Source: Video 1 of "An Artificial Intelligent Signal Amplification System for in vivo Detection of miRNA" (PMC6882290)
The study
The authors design a probe made of two synthetic double-stranded DNAs, SQ (signal strand plus quencher strand) and FP (fuel strand plus protect strand), intended to react with a chosen target microRNA such as miR-484 and give fluorescence. They test it in solution, in cells, in rodents and on human liver samples.

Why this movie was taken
It is part of the basic physical characterisation of the probe. No cells are filmed. DNA diluted in NiCl2 (about 5 µM DNA, 10 mM NiCl2) was placed on cleaved mica and imaged in water by high-speed atomic force microscopy in ac mode, 200 x 200 pixels. There is no fluorescent marker; in AFM images of this kind, brighter orange normally means greater height above the surface. Single panel, 85 frames, no printed clock or scale bar; frame interval and field size are not given. From the file order this is probably one of the double-stranded DNAs without target microRNA, but whether it is SQ, FP or both is not certain.

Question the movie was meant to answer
What do the probe DNA molecules look like on the surface, in shape and size, and how do they behave over time?

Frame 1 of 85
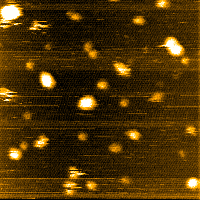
The system is a population of short synthetic DNA duplexes, probably SQ, FP or both, lying on mica under water with no target microRNA expected. In probes of this type, a microRNA typically pairs with an exposed stretch of one strand and displaces its partner; the fuel strand then frees the microRNA to act again, so each target yields many fluorescent signals. None of that chemistry can be read here. The movie instead asks what shape the duplexes take and how firmly they hold to a surface. DNA and mica are both negatively charged, so Ni²⁺ bridges them; in other work this hold ranges from loose at about 1 mM to strong at 50 mM, and nickel salts can precipitate on the mica (PMC12478299).

At the start, the DNA is adsorbed as scattered, compact particles rather than long threads or a network, as expected for short duplexes, whose rod shape the tip would blunt. Many are low, rounded or slightly elongated, and could be single duplexes or small groups. A few stand much taller, one of them two-lobed, so these are probably clusters held by Ni²⁺, although nickel salt or contaminants remain possible. Several particles break into ragged streaks between neighbouring scan lines, suggesting that they wobble, slide or are pushed by the tip while being scanned, whereas smooth-edged ones seem better anchored. One frame cannot tell spontaneous motion from tip-driven motion.

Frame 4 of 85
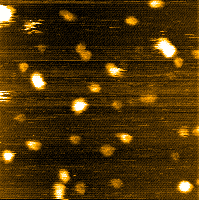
Most of the DNA stays attached through these scans. Nearly all particles shift together by a similar amount, which is stage or sample drift, while their spacing and the touching low pair are largely preserved. The particles entering at one edge are therefore not new adsorption.

Within this stable pattern, individual particles behave differently. One mid-height particle changes its tilt by the second scan and does not return to it, so it has probably pivoted on its Ni²⁺ contacts. The small, low particle beside a taller neighbour is gone from its place after the first scan; it may have desorbed, been swept off by the tip or joined that neighbour, where a faint bump shows only briefly. The most ragged particle, near the tallest cluster, remains ragged yet stays at its site, which suggests a loosely tethered molecule or cluster rather than a freely diffusing one. The outlines of the tall clusters flicker without lasting change. No particle stretches into a thread or visibly splits in two.

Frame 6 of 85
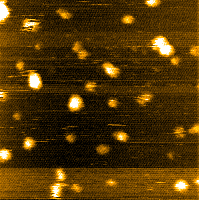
Most of the DNA still keeps its sites while shape changes occur within individual particles, so the Ni²⁺ contacts seem to hold a particle in place yet leave parts of it free to move. The clearest case is the mid-height particle at the lower left: elongated at first, it is compact and rounder in both later scans, so a duplex or small cluster has probably pivoted or packed together. The low, flat particle right of centre takes a new tilt and streaks only in the last scan, so its movement is less certain.

The tall two-lobed cluster now resolves into two rounded lobes that still touch; this supports an assembly of smaller units, not separation. Its ragged edge and the streaked side of the central elongated particle have both smoothed, perhaps as loose ends settled or the tip pulled less. A low particle near the lower left edge appears in one scan only, so brief binding is possible but unproven.

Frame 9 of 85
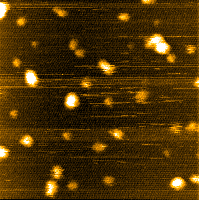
The ragged particle beside the tallest cluster settles: it streaks through most of this interval, then in the last scan is compact, lower and displaced slightly beyond the shared drift. A loosely held DNA molecule or cluster has probably found a firmer Ni²⁺-bridged contact, which fits the earlier tether idea. Loss of a loose, tall portion to the water or the tip would look similar, and the smaller height makes that a real possibility.

Elsewhere, the DNA keeps its layout but remains flexible. The low particle right of centre goes from streaked and tilted to compact and tilted, then broad and rounded, as if a duplex or small group repeatedly repacks. The two-lobed cluster stays joined, but its upper lobe broadens outward in the last scan, so the edge smoothing noted earlier did not last; a mobile end or a newly attached duplex could explain this. A faint particle appears above it in that same scan, too briefly to call adsorption.

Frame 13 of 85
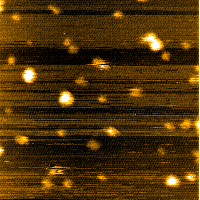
The clearest change is in the lower-left pair of DNA particles, which loosens in stages. The lower partner starts tall and elongated, briefly appears as two low pieces, then loses its far end and stays small and compact for the last two scans. A cluster held by Ni²⁺ has probably shed one or more duplexes to the water or the tip, though repacking is also possible. Its upper partner breaks progressively into wide streaks without leaving its site, so its contacts have probably weakened to a tether.

The baseline now jumps between bands of scan lines, so small height losses elsewhere, and the fading of the faint particle above the two-lobed cluster, cannot be read as desorption. That cluster stays joined and keeps a tapering, ragged outer end, more like a mobile end than a firmly added duplex. The tall left cluster becomes notched, flattens, then rounds up, probably by local rearrangement or tip contact. Most other DNA keeps its layout, apart from shared drift.

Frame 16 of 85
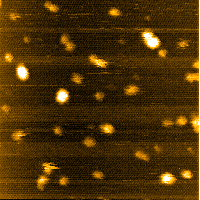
A DNA particle has probably newly bound to the mica. A distinct, elongated particle lies in the lower right of the field, on a patch that was bare in the three earlier scans. It is far from any edge, so drift cannot have carried it in, and its smooth outline suggests that Ni²⁺ already holds it well. It could have come from solution. Alternatively, the particle at the nearby right edge is reduced to a faint remnant in this same scan, so a piece may have detached and rebound, perhaps with help from the tip. One scan cannot show whether it will stay.

The lower-left pair weakens my earlier idea of shedding: the lower partner is elongated again from the next scan onward, which favours repacking or a mobile end. Its upper partner narrows but still streaks, so it remains loosely held. The two-lobed cluster's outer lobe streaks, then becomes compact, probably as its loose end settles, although the baseline is also quieter now, which sharpens outlines and reveals faint particles.

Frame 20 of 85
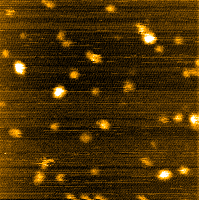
The newly arrived DNA particle is staying on the mica, but it is mobile. It streaks in the next scan, becomes compact, then jumps toward the tall cluster at lower right and holds its new position for two scans. It moves opposite to the shared drift, so this is true displacement. Its Ni²⁺ contacts probably broke and re-formed nearby, although the tip may have pushed it. I was therefore wrong to read its smooth outline as firm attachment.

The two-lobed cluster's outer lobe also loosens: it almost separates, smears against its partner, streaks, and ends clearly lower and ragged, while the inner lobe stays tall. It may have flattened or lost some duplexes, which undercuts its apparent settling. The lower-left pair briefly merges and parts again, with the upper partner still streaking, so their contact is reversible. Most other DNA keeps its layout, and the particles appearing along the bottom edge drifted in rather than adsorbed.

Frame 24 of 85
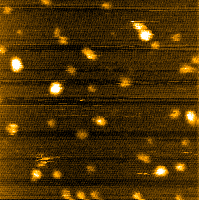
A DNA particle has probably hopped across the mica. The low particle left of the right-edge tall cluster streaks for two scans, as a loosely held molecule would, then leaves its site. In the same scan that it goes, a compact particle appears on bare surface farther down and toward the right edge, too far inside the field to have drifted in, and is still there one scan later. Failing Ni²⁺ contacts that re-form nearby would explain both, but desorption plus an unrelated arrival, or tip pushing, would look the same.

The mid-height particle above the tall central-left cluster becomes lower and more diffuse and stays so while its small neighbour barely changes, so it probably flattened or lost a duplex. The two-lobed cluster's outer lobe becomes tall and compact again, so its earlier lowering was more likely reversible repacking than lasting loss. The lower-left pair's upper partner still streaks on its tether, and the earlier arrival shows no further jump.

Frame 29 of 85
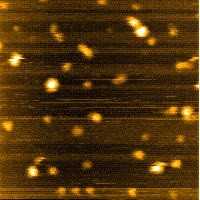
The DNA mostly holds its sites on the mica, and its changes are mainly reversible repacking. The mid-height particle above the tall central-left cluster wavers, then stays compact and taller for the last three scans, so the flattening I described was probably a change of shape, not loss of a duplex. The low particle right of centre swings between compact and elongated, as before. The lower-left pair's upper partner briefly bridges to its neighbour, then shrinks to a thin piece still on its tether.

A contact is forming at the right. From the second scan on, the low particle beside the right-edge tall cluster is longer, and the gap between them fills from almost bare mica to about half the particle's height, so the two have probably begun to touch. The presumed hopper keeps its place throughout, so its Ni²⁺ contacts have held for now.

In the last scan, a small particle stands above the two-lobed cluster. A fainter spot had flickered at this same site in several earlier scans, so this is probably material that comes and goes or lies more firmly at times, rather than a first arrival on bare mica. The lower-right tall cluster extends a ragged arm toward its neighbour in that scan only, perhaps a loose end or tip drag. The tall particle at the right edge drifted in.

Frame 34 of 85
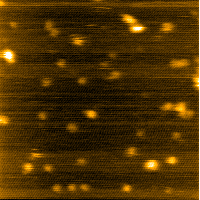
The tall central-left cluster is coming apart on the mica. It stays tall for two more scans, then shrinks, streaks, and ends as a low remnant no taller than nearby small particles. The other tall clusters do not collapse with it, so this is a local loss. Loosely held duplexes probably came away in steps, pulled by the tip or as Ni²⁺ contacts failed; a fragmenting contaminant would look similar.

The central elongated particle also loosens, streaking, then shortening to a compact but still ragged piece, with streaks beside it in the second-last scan. Two faint particles appear on bare mica nearby in the last scan, possibly shed fragments that rebound.

The small particle beside the two-lobed cluster shifts against the drift toward its right neighbour, then vanishes as that neighbour broadens, so the two have probably joined. By contrast, the mid-height central particle breaks into streaks for one scan and recovers. The lower-right cluster's arm is gone from the next scan, so it was transient.

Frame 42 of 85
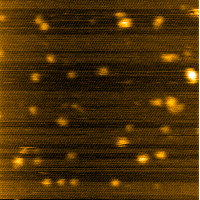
The mica is losing some DNA, mostly abruptly. The ragged particle between the upper-left touching pair and the two-lobed cluster breaks into streaks in the next scan, then disappears for good, so it probably desorbed or was swept away as its Ni²⁺ contacts failed. In the same scan that it goes, the mid-height central particle, which lies below and to the right of the low central-left remnant, collapses to a thin, faint, elongated piece and stays that way with about a fifth of its earlier volume. Most of a small cluster has probably left, perhaps leaving one duplex lying flat. Its compact outline just before was therefore no sign of firm attachment. The two faint central particles I suggested had rebound are soon gone as well, so they never anchored lastingly.

Elsewhere, loosening is partly reversible. The particle above the central-left remnant flattens for a few scans, then is compact and tall again. The lower-right tall cluster turns ragged and low, then becomes compact again but smaller. The low particle to its upper left nearly vanishes into streaks and recovers. The two-lobed cluster's outer lobe streaks, then ends reduced, which may again be repacking. The upper-left pair and the bottom row barely change beyond drift, so attachment strength differs between particles.

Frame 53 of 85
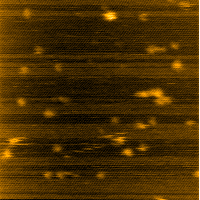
The mica is now losing DNA more widely. The low particle right of centre streaks, fades and is gone by the last three scans, probably desorbed as its Ni²⁺ contacts failed. By the last scan, the lower partner of the upper-left pair, the leftmost bottom-row particle and a small particle in the lower-left group have also gone, so I was wrong to treat the upper-left pair and bottom row as well anchored. The tallest right-edge particle loses more than half its volume in a single scan, then shrinks further, and the two-lobed cluster's outer lobe falls to a trace while its inner lobe becomes lower. Several low particles nearby keep their heights, which points to shed material rather than a global height shift.

Attachment continues too: the particle already touching the right-hand cluster opens and closes a notch against it from scan to scan, and by the last scan the two form a more continuous bent chain. At the lower right, the tall pair keeps its sites, but the particle to its upper left jumps sideways against the drift, then breaks into streaks. The pair's right member shrinks at about the time of the jump, and a compact particle appears on bare mica above it, perhaps a rebound fragment. So many sites loosening late suggests rising tip force, though weakening Ni²⁺ bridging is possible.

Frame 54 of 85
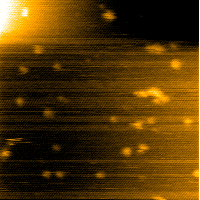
Another DNA particle has probably left its place. The tall, streaking particle just above the compact lower-right pair is gone in this scan, along with the scattered streaks to its left, while the pair keeps its site. Failed Ni²⁺ contacts or the tip could have freed it. The right member of that pair looks larger but has a gap across it, so it may have caught some of the material, although this is a guess from one scan. The lower-left pair's streaking upper partner, which drift has now carried to the left edge, is reduced to thin streaks, which fits a molecule barely tethered, while the bottom-row particle with a trailing arm becomes compact.

The bent chain stays joined, and most other DNA moves only with the shared drift. The two particles missing from the upper right corner cannot be called desorbed, because a strong baseline tilt hides that corner; it also makes the inner lobe's apparent height loss unreliable.

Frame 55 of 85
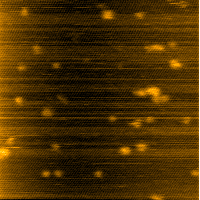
Most of the DNA holds its sites over this scan, and the clearest change is a recovery. The ragged particle near the left edge, which had been reduced to thin streaks, is a small, compact piece again at almost the same place. A tether of Ni²⁺ contacts has probably kept it there while it moved, and it now lies more quietly, although a lighter tip pass would look similar. Its taller neighbour looks higher, but the baseline has also risen along that edge.

With the tilt gone from the upper right corner, both hidden particles are visible, so they never desorbed, and the inner lobe is compact and tall, so its apparent loss was not real. The particle above the lower-right pair is still absent, which strengthens the case that it left. The pair's right member closes its gap without growing, so my guess that it caught material gains no support. The bent chain stays joined, its lobes more distinct, as expected for an assembly of smaller units.

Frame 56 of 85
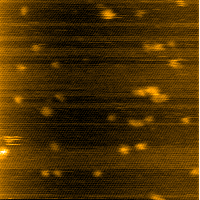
The ragged DNA particle near the left edge has loosened again. Its compact shape breaks into a few long, parallel streaks at the same site, so the quieter state I described last time did not last. It probably switches between lying against the mica and swinging on a tether of a few Ni²⁺ contacts, moving faster than the tip can scan it. The tip may be dragging it as well, but its taller neighbour stays compact, so the loosening is local.

Other particles change shape without leaving. The tall one above the bent chain turns ragged and streaked, as if part of it had come loose, while the elongated one above that separates into two touching lobes, consistent with a small assembly. By contrast, the ragged member of the close pair below the chain becomes a smooth, elongated piece, probably lying flatter. The chain stays joined, and no clear loss or new attachment occurs.

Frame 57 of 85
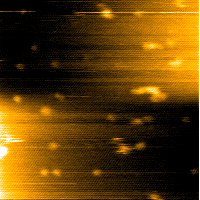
One member of the compact lower-right pair has lost its quiet attachment. The left DNA particle, smooth in the last scan, is now broken into ragged streaks, and a small separate piece lies on the previously bare mica just above it. Part of the cluster has probably swung loose or been shed as some Ni²⁺ contacts gave way. Material freed from the particle that vanished from this area earlier could also have landed there, or the tip could have pulled the piece out. Its right partner stays compact, so the disturbance is local.

The tall particle above the bent chain is less streaked but also thinner and lower than before it turned ragged, so it may have shed part of itself, although the tilted baseline makes its height uncertain. The elongated one above that no longer shows two clear lobes, which may be reversible repacking. The left-edge particle still streaks on its tether, and the chain stays joined. A strong baseline tilt reverses partway through the scan, so the faint upper-left and right-edge particles cannot be read as losing DNA.

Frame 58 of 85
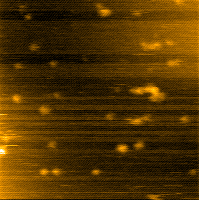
The loosened DNA particle in the lower-right pair has settled again. Its ragged streaks are replaced by a compact, rounded outline at nearly the same site, and the small piece above it is gone. The simplest reading is that a mobile part of the cluster swung out and folded back, with enough Ni²⁺ contacts left to hold it in place. The piece could instead have desorbed or been swept off by the tip, so last scan's suggestion of shedding is now less likely but not excluded. The right partner barely changes.

In the upper left, the mica regains a particle: a compact one lies at the site the touching pair's lower partner had left, while the upper partner is less than half its earlier size. DNA has probably slipped from one site to the other, although an unrelated arrival would look the same. The elongated particle well above the bent chain again shows two lobes, which supports an assembly that repacks without separating. The chain itself stays joined. With the baseline more even, the faint right-edge particles are clear, so their DNA was not lost, but the particle just above the chain is still about half as tall as before it turned ragged, so it has probably shed material. The left-edge particle still streaks on its tether. A faint spot left of the chain is too weak to call adsorption.

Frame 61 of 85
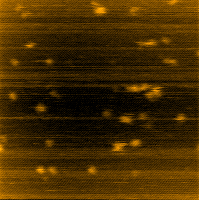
The bent chain of DNA loosens at its bend. It stays joined for two more scans, but in the last a gap separates its straight arm from its streaked lower lobe. Contacts between the units have probably weakened, though one scan cannot distinguish parting from a tip-disturbed joint.

Below it, the close pair, which had nearly merged, parts again into a larger compact particle and the smaller one, so their contact was brief. A faint patch on the mica beside them persists for three scans. Faint spots had flickered there before, so it is probably weakly held material that comes and goes, and a shed duplex is only one explanation. The left member of the lower-right pair turns ragged again after its quiet spell.

Two low particles, near the lower right corner and at the bottom edge, vanish after the first scan. Drift should have carried the bottom one farther in, so both probably desorbed or were swept away. The faint spot left of the chain recurs, so it is probably adsorbed material after all.

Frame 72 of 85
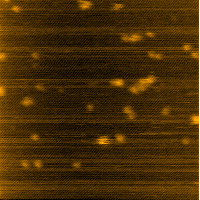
The bent chain of DNA comes apart at a different point from where it had gapped. The gap at the bend closes again over the next scans, so that was only a temporary disturbance. The chain then breaks farther along its straight arm. A compact end piece stays behind, while the neighbouring material streaks above the lower lobe, reaches away from the old partner, and finally lies quieter as one straight, tilted rod of touching lobes. Probably a middle unit lost its contact with the end piece and swung round on the lower lobe, finding new Ni²⁺ contacts. Tip pulling could help, but the tidy halves favour an assembly of separable units.

Below it, the close pair fuses: both members streak toward each other in one scan, and in the next a single particle has replaced them. It shifts its position and alternates between compact and bent without parting again, so two separate particles have joined on the mica. The faint patch beside them is gone, so it was not lastingly bound. A left-side particle streaks and disappears, probably desorbed. A bottom particle strengthens briefly and then vanishes.

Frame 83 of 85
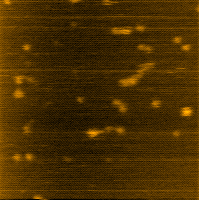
The DNA rod left by the broken chain unfolds into a longer, bent assembly, so its settled look did not last. It first opens into two lobes, then swings a thin, streaked arm outward, growing by about half in length. The arm is not fixed: it folds back into a short rod for one scan, reaches out again, streaks, gaps and rejoins. Its units have probably slid from side-by-side to end-to-end contact, although tip pulling could also extend them.

The chain's old end piece streaks, then vanishes. In that same scan a streaked mass lies on a faint particle far to its left, and one scan later a compact particle stands just beyond, with the faint one back to its old form. The tip may have carried the piece along the scan direction in two steps, but desorption and an unrelated arrival would look the same. In the upper left, a particle appears where the low one right of centre had been lost, is missing for one scan, returns, then nearly fades, so this spot on the mica seems to bind DNA repeatedly.

In the lower pair, the right member stretches: most of it shifts away from its streaking partner, leaving a thin piece behind, and by the last scan that piece and the partner look bridged. The rightmost bottom-row particle shrinks abruptly to a faint remnant, probably having lost duplexes.

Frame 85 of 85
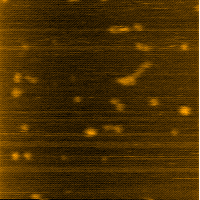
The lower DNA pair does not stay joined: its bridge frays as the left member streaks toward its partner, and by the last scan that member is compact and rounded, with bare mica between them. The joining I described was therefore a brief contact, probably a mobile end that folded back. The right member keeps its two lobes.

The smaller particle beside the upper-right one breaks into streaks, then is gone while its neighbour stays compact, so it probably desorbed or was swept off as its Ni²⁺ contacts failed. The long bent assembly keeps its arm, but shortens in one scan and extends again in the next as a smooth, thin rod, so the extended form recurs without being fixed.

The movie thus ends with compact particles, and a few chains of touching lobes, that wobble, repack, join and leave. Even particles that never left their sites stand about a quarter to nearly a half lower than at the start, so slow fading is shared and need not mean that each one lost DNA. The behaviour fits short duplexes held by reversible Ni²⁺ bridges, but high-speed AFM can itself break strong molecular bonds (PMC7496922), and without a scale or control of tip force, the movie cannot establish single-duplex size or natural mobility.

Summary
Short, synthetic DNA duplexes lie on mica, where Ni²⁺ bridges two negatively charged partners. These contacts probably break and re-form here; in other work Ni²⁺ can hold DNA loosely or firmly, depending on concentration (PMC12478299). Times are frame numbers, because the interval is unknown.

At frame 1, the DNA forms scattered compact particles and several much taller ones, probably clusters. Through about frame 29, most keep their sites while wobbling, pivoting and repacking; one new particle appears at frame 16 and then moves. From frame 26 a particle at the right comes into contact with its taller neighbour and slowly forms a bent chain. Over frames 31-34, a tall central-left cluster collapses to a low remnant, and losses spread by frame 53. Two separate particles fuse near frame 63. The chain breaks at frame 68, and its remaining part unfolds into a long, thin-armed assembly that folds back at frame 78, reaches out again and is still present at frame 85.

DNA therefore both leaves and attaches, but the late population has no very tall clusters. Some simply drifted out of view, since the field shifts by about half its width. Others shed material, and even particles that stay end a quarter to nearly a half lower. Weakening Ni²⁺ contacts or tip force could explain this. The microRNA-triggered reaction is not tested here.

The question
The movie answers partly. The DNA appears mainly as separate, rounded or slightly elongated particles (frames 1, 16 and 42), with later chains of touching lobes (frames 57 and 85). Compact shapes fit short duplexes blunted by the tip, but some particles must be larger assemblies or contaminants such as nickel salt. Actual size is not answered: there is no scale bar or height calibration, and SQ cannot be told from FP.

Behaviour is clearer. Particles stay, streak, change shape, move, join or disappear (frames 16-24, 34, 53, 57 and 61-85), and a few spots lose and regain a particle (frames 52-58 and 76-82). The movie cannot separate spontaneous motion from tip-driven motion, and shared drift and baseline jumps, strongest at frames 54 and 57, limit judgements of faint particles.

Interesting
1. Lobed chains join, break and extend (frames 26-85). Duplexes may stack end to end or pair through exposed single strands; DNA origami blocks join by blunt-end stacking and rearrange by diffusing on mica (PMC5312864). If that also happens in solution, it could affect probe availability or background signal. The shape changes are clear, the mechanism is a guess. Test by blocking the exposed strands or capping the ends, and by running native gels or light scattering with and without Ni²⁺.

2. One particle, the upper partner of the lower-left pair, streaks on and off at one site from frame 10 until drift carries it to the left edge near frame 60. A tether of few contacts is likely, but tip dragging could mimic it. Test by varying tip force, scan speed and Ni²⁺.

3. Tall clusters shrink, sometimes abruptly (frames 31-34 and 47-48), while low particles nearby change little. They may be Ni²⁺-linked duplexes that come apart; I am moderately sure material is lost, less sure it is DNA. Test with DNA-free buffer, DNase or EDTA, and compare scanned with unscanned areas.

